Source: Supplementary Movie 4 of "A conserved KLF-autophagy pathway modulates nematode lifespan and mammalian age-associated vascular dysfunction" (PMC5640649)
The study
The authors test what Kruppel-like transcription factors (KLFs) do in ageing, using C. elegans and mammalian blood vessels. In the worm they remove or overexpress klf genes and measure lifespan, autophagy and signs of ageing, including movement.

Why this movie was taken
It is one of six example recordings from the locomotion assay, covering wild-type (N2) and klf-3 overexpressing (klf-3 o/e) worms aged 1, 5 and 9 days. This one shows a single klf-3 o/e worm aged 1 day (probably of adulthood), carrying extra klf-3 under its putative native promoter. The worm was moved to a fresh NGM agar plate without OP50 bacteria and filmed through a stereomicroscope, one greyscale panel with no fluorescence shown. The tracking system has a motorised motion system, so the background may shift. The methods give 2 images per second for 2 min, with the first 30 s discarded; whether the file is trimmed, and its playback speed, are not stated. No clock or scale bar.

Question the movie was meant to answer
How does a klf-3 overexpressing worm of this age move on food-free agar, and how fast does it travel?

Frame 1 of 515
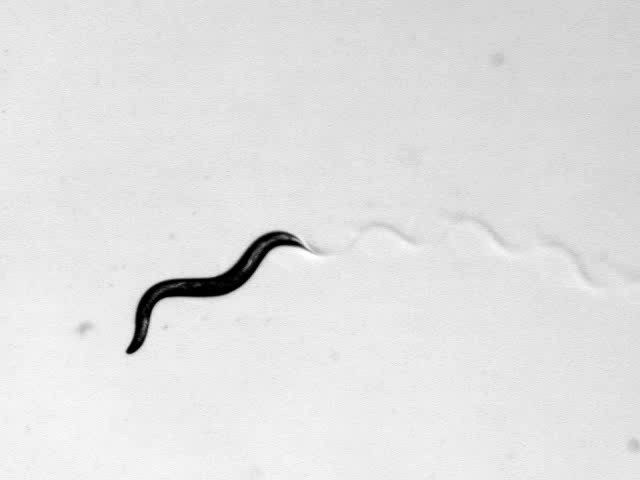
This young adult klf-3 overexpressing worm appears to be crawling forward: a sinusoidal groove in the agar leads up to its thin, tapering tail, while the blunter end, probably the head, points onto unmarked agar. Its body holds about one and a half alternating bends, and the groove behind repeats a similar wave, as expected when each segment follows the path of the one ahead.

In C. elegans generally, the worm lies on its side and bends dorsoventrally. Cholinergic motor neurons excite body-wall muscle on one side while GABAergic neurons relax the opposite side. Stretch feedback helps pass each bend from head to tail, and the thin water film presses the body into the agar, so it slips little sideways and backward-travelling waves push it forward. The dense intestine probably makes most of the body opaque in transmitted light.

Without bacteria, worms typically search, mixing forward runs with reversals and turns. The assay reads the combined output of neurons, muscle and energy supply, which declines with age. Extra klf-3 might preserve it, perhaps through autophagy, but day 1 is mainly a youthful baseline. The smooth, full-bodied posture suggests intact coordination; speed cannot be judged from one frame.

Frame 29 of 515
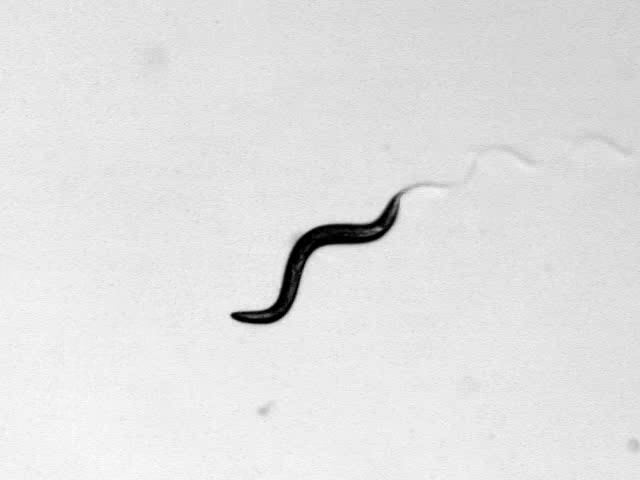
The worm crawls steadily forward through slightly more than one undulation, which confirms that the blunt leading end is the head. The head swings to one side, then makes a deeper bend to the other, and by frame 24 the body is nearly back in its starting posture. Each bend passes toward the tail while staying nearly fixed on the agar. The tail leaves a fresh groove where the body had been bent, so most of the wave becomes forward thrust and little is lost to slip. That cycle carries the worm nearly 0.4 body lengths; the later jump in position is the stage recentring.

In other work, AVB command interneurons and B-type motor neurons sustain such forward waves, while head motor neurons such as SMD and RMD shape the head swings. The deeper bend here probably steers the path gradually toward that side. No reversal occurs. Speed stays relative because the frame interval is uncertain.

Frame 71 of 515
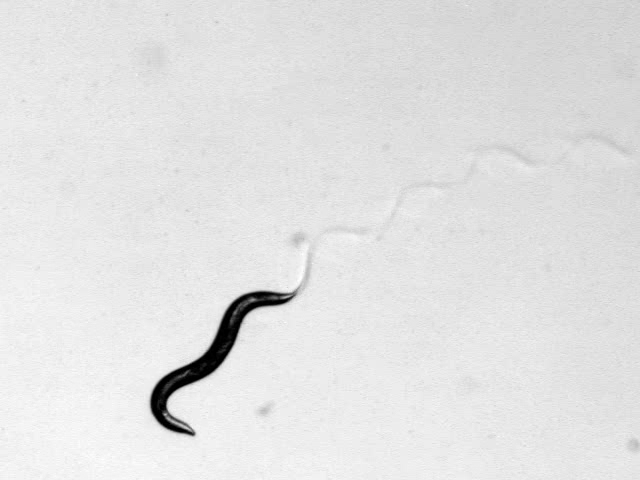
The worm keeps crawling forward while steering its path toward one side, and it ends with its head starting a sharp turn that way. Its head completes one full swing by frame 50 at about the earlier stride, then the pace falls by about 40% between frames 57 and 64 without stopping. Faster movement resumes as the head and neck curl into the deepest bend so far. Older grooves run more nearly straight across the plate, whereas the newest segment and the body angle away toward this same side, supporting the earlier steering idea.

Probably the neck muscles on the inner side are contracting longer or harder than their opposites, through head motor neurons such as SMD, while the body wave continues behind. In other work, food-deprived worms steer gradually by unequal head swings or reorient with sharp turns. This could become either, since the head is still far from the tail, as it would not be in an omega turn. No reversal is seen, and a single slowing fits ordinary pacing rather than weakness.

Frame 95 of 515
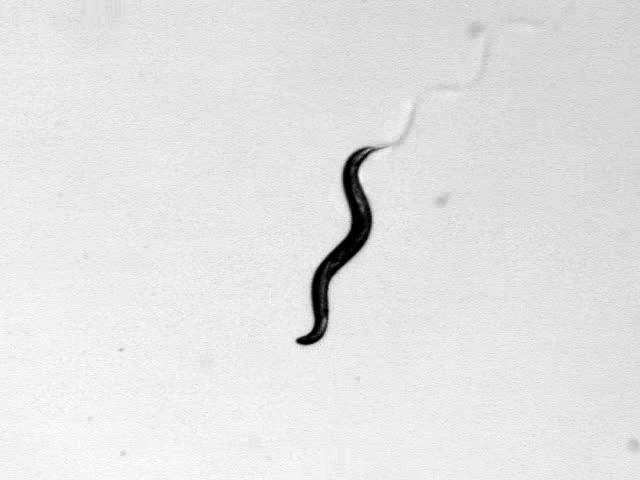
The worm resolves the sharp head bend as a gradual change of course, not an omega turn. Its head swings back to the opposite side by frame 83, returns more shallowly by frame 91 and hooks across again by frame 95, without approaching the tail or reversing. The deep bend travels to near the tail while staying almost fixed relative to marks on the agar. The body follows through it and ends up angled well away from the older track, so the exaggerated head swing has redirected the whole animal.

Probably the neck muscles lost their one-sided bias and resumed alternating contraction, while stretch feedback through the B-type motor neurons carried the earlier bend backward.

The head cycle takes about 20 frames, similar to or slightly quicker than before, and the body advances roughly 0.4 body lengths over the interval. The earlier slowing was therefore brief, and stride per undulation is preserved. Wild-type worms of this age may do the same, so this cannot yet be credited to extra klf-3.

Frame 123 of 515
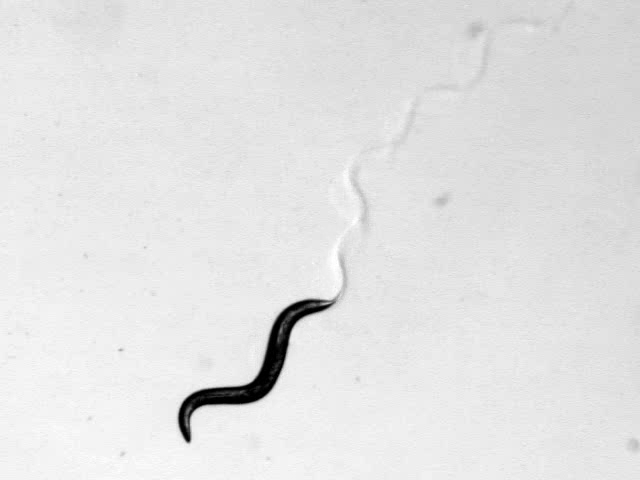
The worm speeds up within its forward run and steers back toward its older course, so the turn in my last note was a temporary deviation rather than a lasting reorientation. The head makes a longer, deeper swing toward the opposite side from that turn by frame 100, crosses back by frame 109, and repeats the pair by frame 123. As these bends pass backward, the body axis comes close to the line of the older track. Probably head motor neurons such as SMD now bias the neck muscles toward the other side, the gradual steering worms use while searching.

The head repeats its cycle in about 17–19 frames, carrying the body just over 0.4 body lengths per cycle and about 0.65 overall, while marks on the agar stay still. That is roughly 20% faster than in the last interval and half as fast again as in the first straight stretch before the slowing near frame 60. Stride is kept while the beat quickens, so the gain comes mainly from rhythm. The tail follows the bends already pressed into the groove, so slip remains small, and steering is layered onto this quicker body wave without interrupting it.

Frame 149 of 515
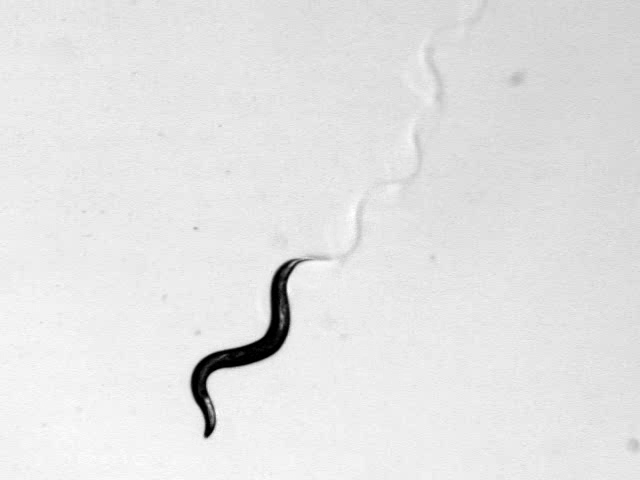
The worm holds its forward run and settles onto its older heading: the body axis now lies almost parallel to the track behind it, largely completing the correction described in my last note. The head bends deeply to one side by frame 127, swings fully across by frames 136–140, then returns more shallowly, and its tip is already curling back by frame 149. The one-sided neck drive, probably from head motor neurons such as SMD, therefore seems to be easing toward balanced alternation.

The agar is stationary after frame 127, and the deep neck bend passes nearly to the tail in about 20 frames while staying almost fixed on the agar. That is roughly one head cycle, so the body wave keeps pace with the head rhythm. The tail advances in near-equal steps, and the worm covers about 0.55 body lengths overall without pausing or reversing.

Taken at 2 images per second, a cycle would last about 10 s, whereas in other work most forward crawling undulates at about 0.5 Hz, with a slower mode near 0.17 Hz (PMC7986531). Also, 515 frames would exceed the 2-minute recording, so absolute speed should not be inferred from frame counts.

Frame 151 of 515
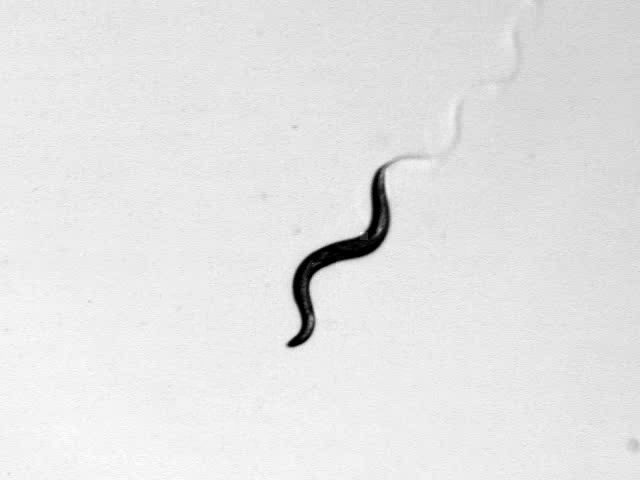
The worm continues the same forward crawl and is now starting its next head bend. The tip that had just begun to curl back at frame 149 hooks clearly across within two frames, so that curl was the start of a swing, not a brief flicker. Probably the head and neck muscles on the side it bends toward are contracting while the opposite muscles relax, the reciprocal switching that seeds each body wave.

Behind the neck, the established bends stay almost fixed relative to marks on the agar as the body slides through them by roughly 6% of its length. That is at least the brisk pace of the recent cycles, so propulsion does not falter while the head reverses its bend. The larger shift of worm and groove together is the stage recentring, not a burst of speed. There is no pause or backward movement, and the interval is too short to judge whether the steering bias has gone.

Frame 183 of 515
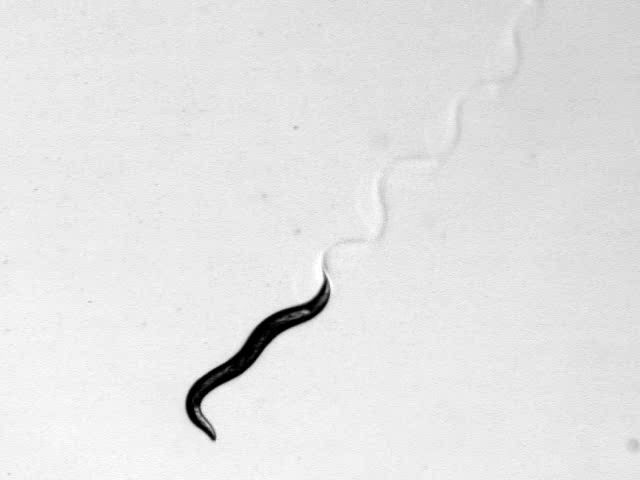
The worm keeps running forward but eases off slightly: it takes shorter strides while its head keeps beating, then swings its head deeply to one side. The swing that began at frame 151 becomes a strong bend by frame 156, and the head repeats its alternation at frames 172 and 178, about 16 frames per cycle. The whole body advances roughly half a body length, but after about frame 162 the tail's progress falls by around a third and stride drops to nearly 0.3 body lengths. The newer bends are shallower, leaving the midbody straighter, and the tail still follows its groove. Gentler muscle bending is therefore a likelier cause than obvious slip or a failing rhythm.

The course stays close to the older track, so the steering bias had largely balanced out. By frame 183 the neck curls back hard, probably through renewed one-sided head motor drive. This could start another gradual turn; the head remains far from the tail, and no reversal occurs.

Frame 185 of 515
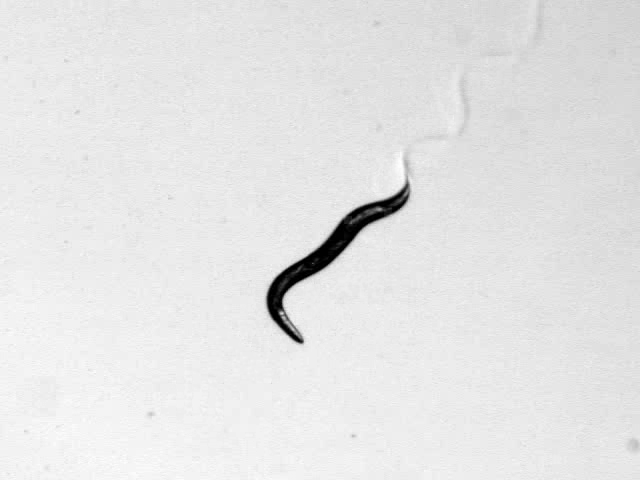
The worm carries its deep head swing into forward travel: the head now extends straight out of the neck bend instead of curling tighter. Relative to marks on the agar, the head tip and tail advance by roughly 4–6% of body length, while the crest of the bend stays nearly fixed, so the body is sliding through it and the bend now sits slightly farther back from the nose. The large shift of worm and groove together is the stage recentring.

Probably the one-sided neck contraction has stopped growing at the tip and is being handed to the muscles behind, while the head muscles relax toward their next swing. The opposite swing has not begun, so a gradual turn remains possible, but the head gives no sign of an omega turn. Progress is at least as fast as in the recent shorter strides, though two frames cannot show whether full stride has returned.

The paler front end is probably the pharynx, ahead of the dense intestine, which further supports the head assignment.

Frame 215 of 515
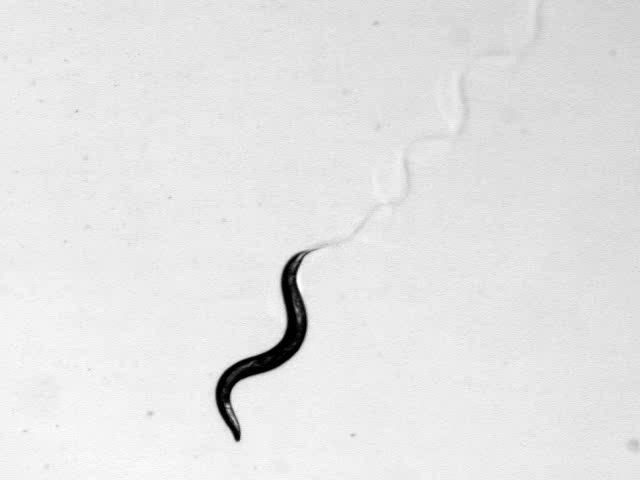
The worm keeps running forward, but it draws out the head swing that follows the deep bend, so one full cycle now takes roughly 27–30 frames instead of 16–20. The tip starts across by frame 190, keeps sweeping until it juts far to the opposite side at frame 205, and hooks back by frame 210. Probably head motor neurons such as SMD hold neck muscles on one side active for longer, a renewed steering bias.

The worm gains about half a body length, so stride per cycle has recovered although pace per frame stays near the recent lower level. The shallow bends noted earlier have now passed off the tail, leaving a straighter stretch of groove. The deep bend reaches the hind body nearly fixed on the agar, so slip remains small.

Averaged over a cycle, the body axis turns about 15° toward that deep bend's inner side, so the long counter-swing offsets it only in part. No omega turn or reversal appears. Neck timing is therefore flexible within the run, and one slow cycle is no sign of weakness.

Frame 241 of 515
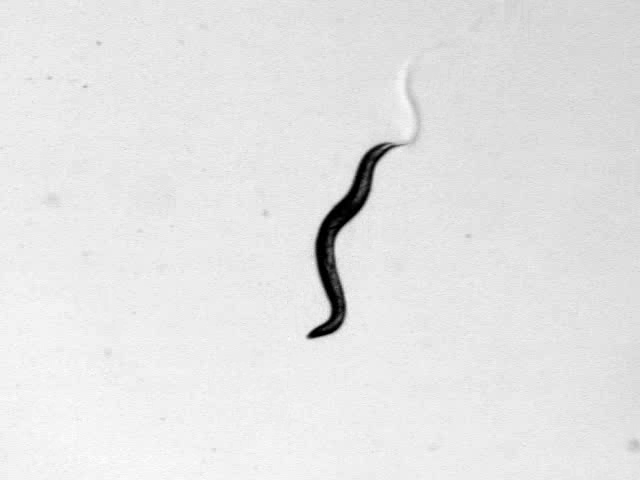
The worm sustains its forward run and regains a quicker head rhythm: the head hooks one way at frame 219, curls hard the other way at frames 228–232, and hooks back by frame 241. That cycle takes about 22 frames, so the drawn-out swing before it was an isolated variation. The animal gains nearly half a body length overall, about 0.4 per cycle, close to its earlier stride.

The curl around frame 230 is deeper and longer-lasting than the swing before it, which leaves only a shallow midbody bend. The body axis now lies roughly 20° off the older track, toward that curl, so the gradual turn is persisting. Probably one-sided drive to the neck muscles steers the worm while the B-type motor neurons keep the body wave going.

The deep bend reaches the tail by frame 237, still nearly fixed on the agar, so traction remains good. No pause, reversal or omega turn appears.

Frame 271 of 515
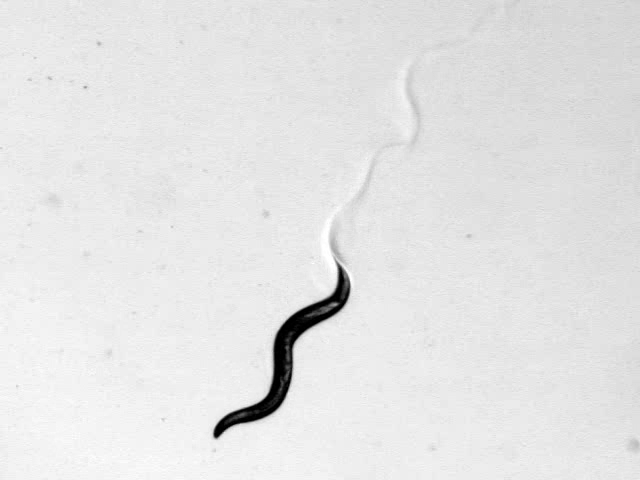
The worm continues its forward run and begins to steer back toward the older track, with a regular head rhythm. The swing hooked at frame 241 extends through frame 246, gives way to a deep opposite bend by frame 256 and starts again by frames 261–266, so a cycle takes about 20 frames. Comparing matching phases, stride is nearly 0.4 body lengths, for just over half a body length in all; the pace is at least as good as in the recent slower stretches.

Averaged over a cycle, the body axis swings about 13° back toward the older track, undoing roughly half of the last turn. Probably the neck's one-sided drive has eased and now favours the opposite side slightly, the same gradual correction the worm made after its earlier turn.

The neck bend, once formed by frame 251, stays almost fixed on the agar and lies near the tail by frame 271, one head cycle later. Body wave and head rhythm therefore remain matched, with good traction. There is no pause or reversal, but without a wild-type comparison this cannot be credited to extra klf-3.

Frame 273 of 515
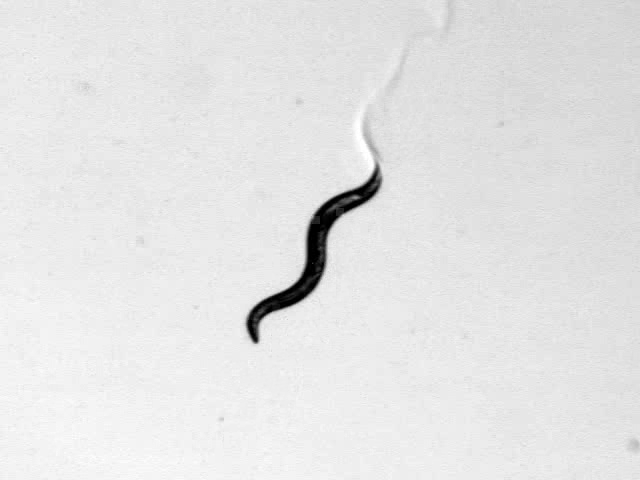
The worm ends its latest sideways head sweep and bends the head back across its line of travel, starting the next body wave without interrupting the forward run. The tip is only slightly hooked at frame 271, curls further one frame later and points clearly back across by frame 273. This is a steady build-up in one direction, not a brief flicker. Probably the head muscles on the new inner side are contracting while their opposites relax, the same reciprocal switch seen around frame 151.

Relative to marks on the agar, the tail and head advance by roughly 5–7% of body length, while the midbody bend stays nearly fixed as the body slides through it. Pace is therefore at least as good as before; the large shift of worm and groove together is the stage recentring. There is no reversal, and two frames cannot show whether this bend will deepen enough to steer the worm off its present course.

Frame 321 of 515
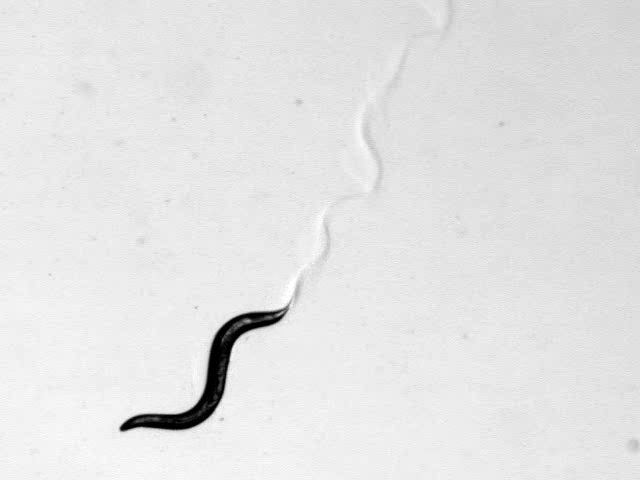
The worm holds its forward run but slows briefly, then recovers. Between frames 273 and 281 the body advances only about 5% of its length, around a third of the pace just before, while the head curls further. The slowing begins in the first steps after a stage move, so plate vibration could have prompted it, although earlier moves had no such effect. The next head swings are short and leave the midbody nearly straight by frame 297. The head then bends deeply by frame 305, hooks back by frame 313 and stretches out to that side by frame 321. A cycle takes about 24 frames with a stride of roughly 0.35 body lengths. The later, deeper bends come with longer tail steps, so thrust probably rises with neck-muscle drive.

The worm covers about 0.7 body lengths on stationary agar, somewhat slower overall than before. A faint imprint beside the forebody suggests that the deep bend of frame 305 was drawn slightly inward, so traction is good but not perfect. Averaged over a cycle, the body axis drifts about 10° further back, which returns the worm close to the course it held before its last gradual turn. No reversal is seen.

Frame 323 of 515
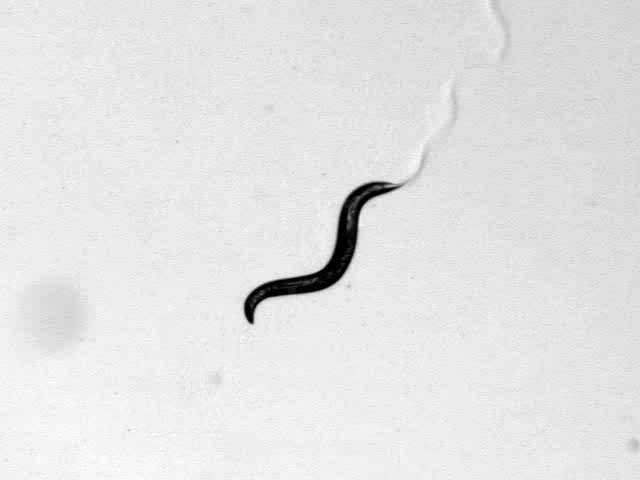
The worm ends the long sideways head sweep and switches to the opposite bend while its forward run continues. Its nearly straight tip at frame 321 hooks across at frame 322 and curls further at frame 323, a progressive swing through the line of travel. Probably the head muscles that held the sweep are relaxing as those on the new inner side contract, as in the switches near frames 151 and 273. This makes a sharp turn toward the sweep's side less likely, though the long sweep could still tilt the path slightly as it passes backward.

Relative to marks on the agar, the tail advances roughly 7–8% of body length, split about evenly between the two steps, and the midbody bend stays nearly fixed. This brisk progress fits recovery from the slowing near frame 281; the large shift of worm and groove together is stage recentring. Much of the head tip's movement is sideways, so the tail is the better guide to speed here. No reversal occurs.

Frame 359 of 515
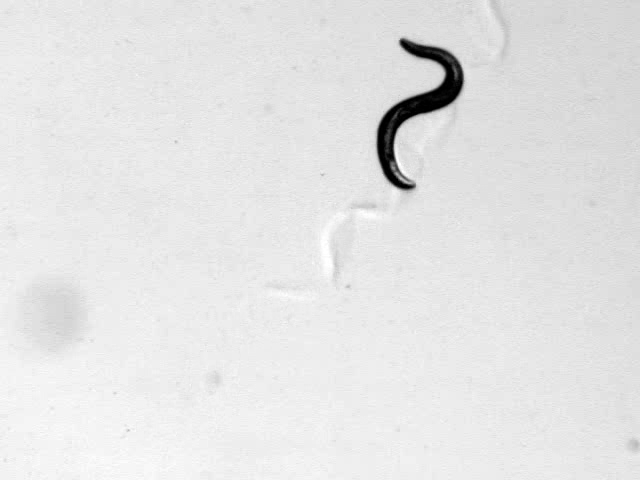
The worm abruptly stops its forward run and reverses, the first reversal of the movie. It switches from a brisk forward pace to backward movement within a frame or two; the hook that began its latest head swing is drawn straight by about frame 326 instead of becoming a new forward bend, and the tail then leads. The thin tail tip is hard to see now, but the body slides back continuously without turning around, so the ends have not swapped.

The tail leaves the old groove by frame 335 and alternates sides, repeating its bend by frame 353, about 18 frames later. Each bend passes toward the head while staying nearly fixed on the stationary agar, and the trailing head exposes a fresh groove. The worm backs up nearly 0.8 body lengths, almost a full body length along its own bends. After a slower start it moves about half as fast again as it had just been crawling forward.

Probably AVA command interneurons and A-type motor neurons have taken over from AVB and B-type drive. In other work, worms off food reverse spontaneously while searching, and long reversals are the ones most often followed by sharp turns (PMC8570696). The switch also comes directly after a stage move, and worms back away from plate vibration (PMC3750945), so this could be an evoked reversal; earlier moves evoked none. The deepening bends might precede a turn, but none has occurred.

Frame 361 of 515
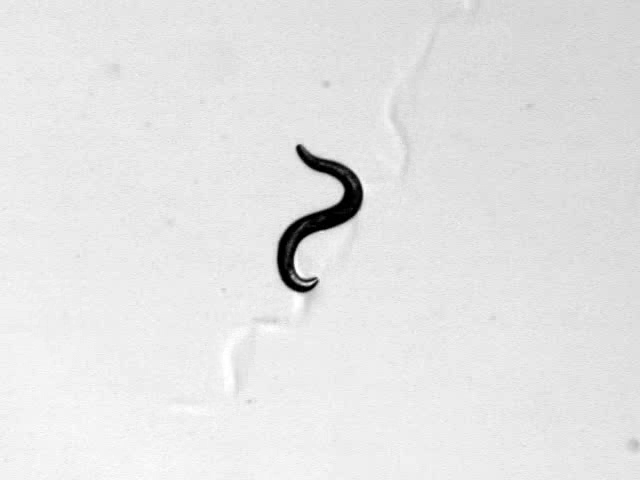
The worm's reversal is running out. The body slides back by about 3% of its length in the first of these two frames, close to the recent reversal pace, and hardly moves along its bends in the second. The tail tip follows the same pattern, turning across the line of travel, toward the side opposite the existing rear bend, and then almost stopping. The two main body bends stay nearly fixed on the agar, so this is not slipping in place. Probably AVA and A-type drive is fading, and the worm is pausing or about to change direction.

The trailing head draws back along the body's path, exposing a little more groove, and hooks more tightly, mostly in the first frame, and it stays hooked as the body comes to rest. The head muscles on the inner side are probably contracting harder. In other work a strong head bend at the end of a reversal can open an omega turn; here the head is still far from the tail and forward movement has not resumed. The large joint shift of worm and groove is stage recentring.

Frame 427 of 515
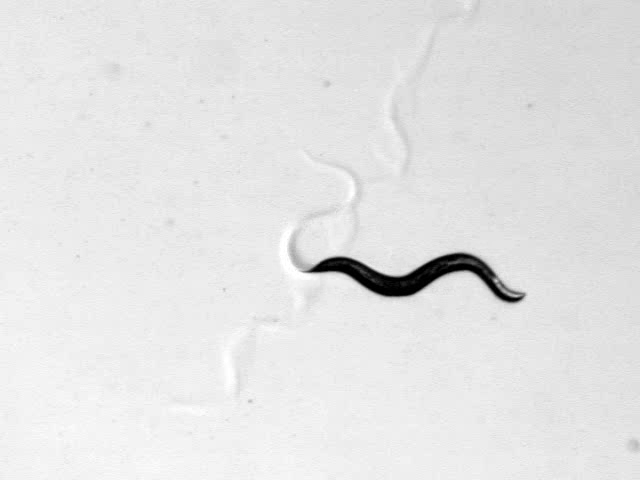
The worm turns its ended reversal directly into forward crawling and makes a large reorientation. The head hook I left open at frame 361 begins moving forward almost at once, becomes a deep forebody bend, and the worm drives through it onto fresh agar, now roughly 130° off its heading before the reversal. The head never approaches the tail closely, so this is a reversal-coupled turn short of a closed omega. The tapering trailing end and pale pharynx in the leading end confirm which end is the head.

The bend stays almost fixed on the stationary agar while the body slides through it and the tail clears it by frame 427. The restart is brisk, about 0.2 body lengths by frame 372, then progress nearly stalls until about frame 383 while the bend is at its deepest. The tail's steps lengthen steadily after that, and head swings settle to about 22 frames per cycle, close to the earlier rhythm.

Probably AVB and B-type drive have replaced AVA and A-type drive, with one-sided neck contraction (SMD and RIV in other work) setting the turn. In other work, reversals longer than half a body length are more often followed by sharp turns than short ones (PMC8570696), and this one fits. It is not specific to klf-3.

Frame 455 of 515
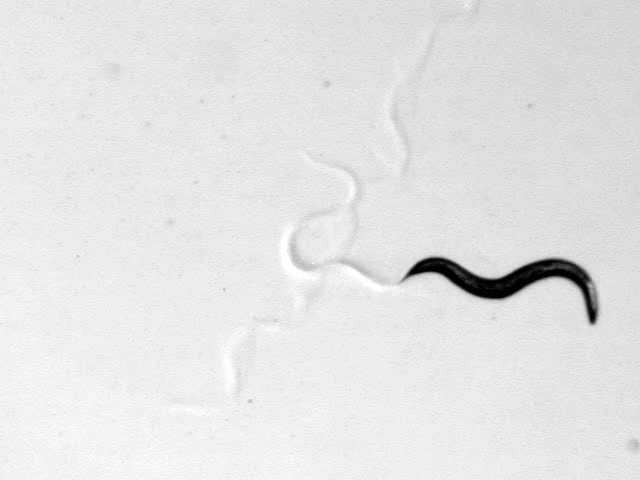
The worm keeps to the course set by its reorientation and crawls forward without pausing, but its head rhythm slows. The head sweeps toward the inner side of the recent turn from frame 427 and hooks back by frame 441. It then bends ever more deeply to the opposite side and has not returned by frame 455, so the cycle takes at least about 28 frames, against 22 before. Probably each set of neck muscles is being held active longer by head motor neurons such as SMD, as in the drawn-out swing near frame 205.

The tail advances in fairly even steps, about 0.35–0.4 body lengths in all, so stride per cycle is nearly normal while pace per frame is low. Bends drift backward by roughly 8% of body length on stationary agar, so a modest share of the wave is lost to slip.

The last swing could steer the worm partly back from the turn, but its body axis has barely changed yet, and no reversal occurs.

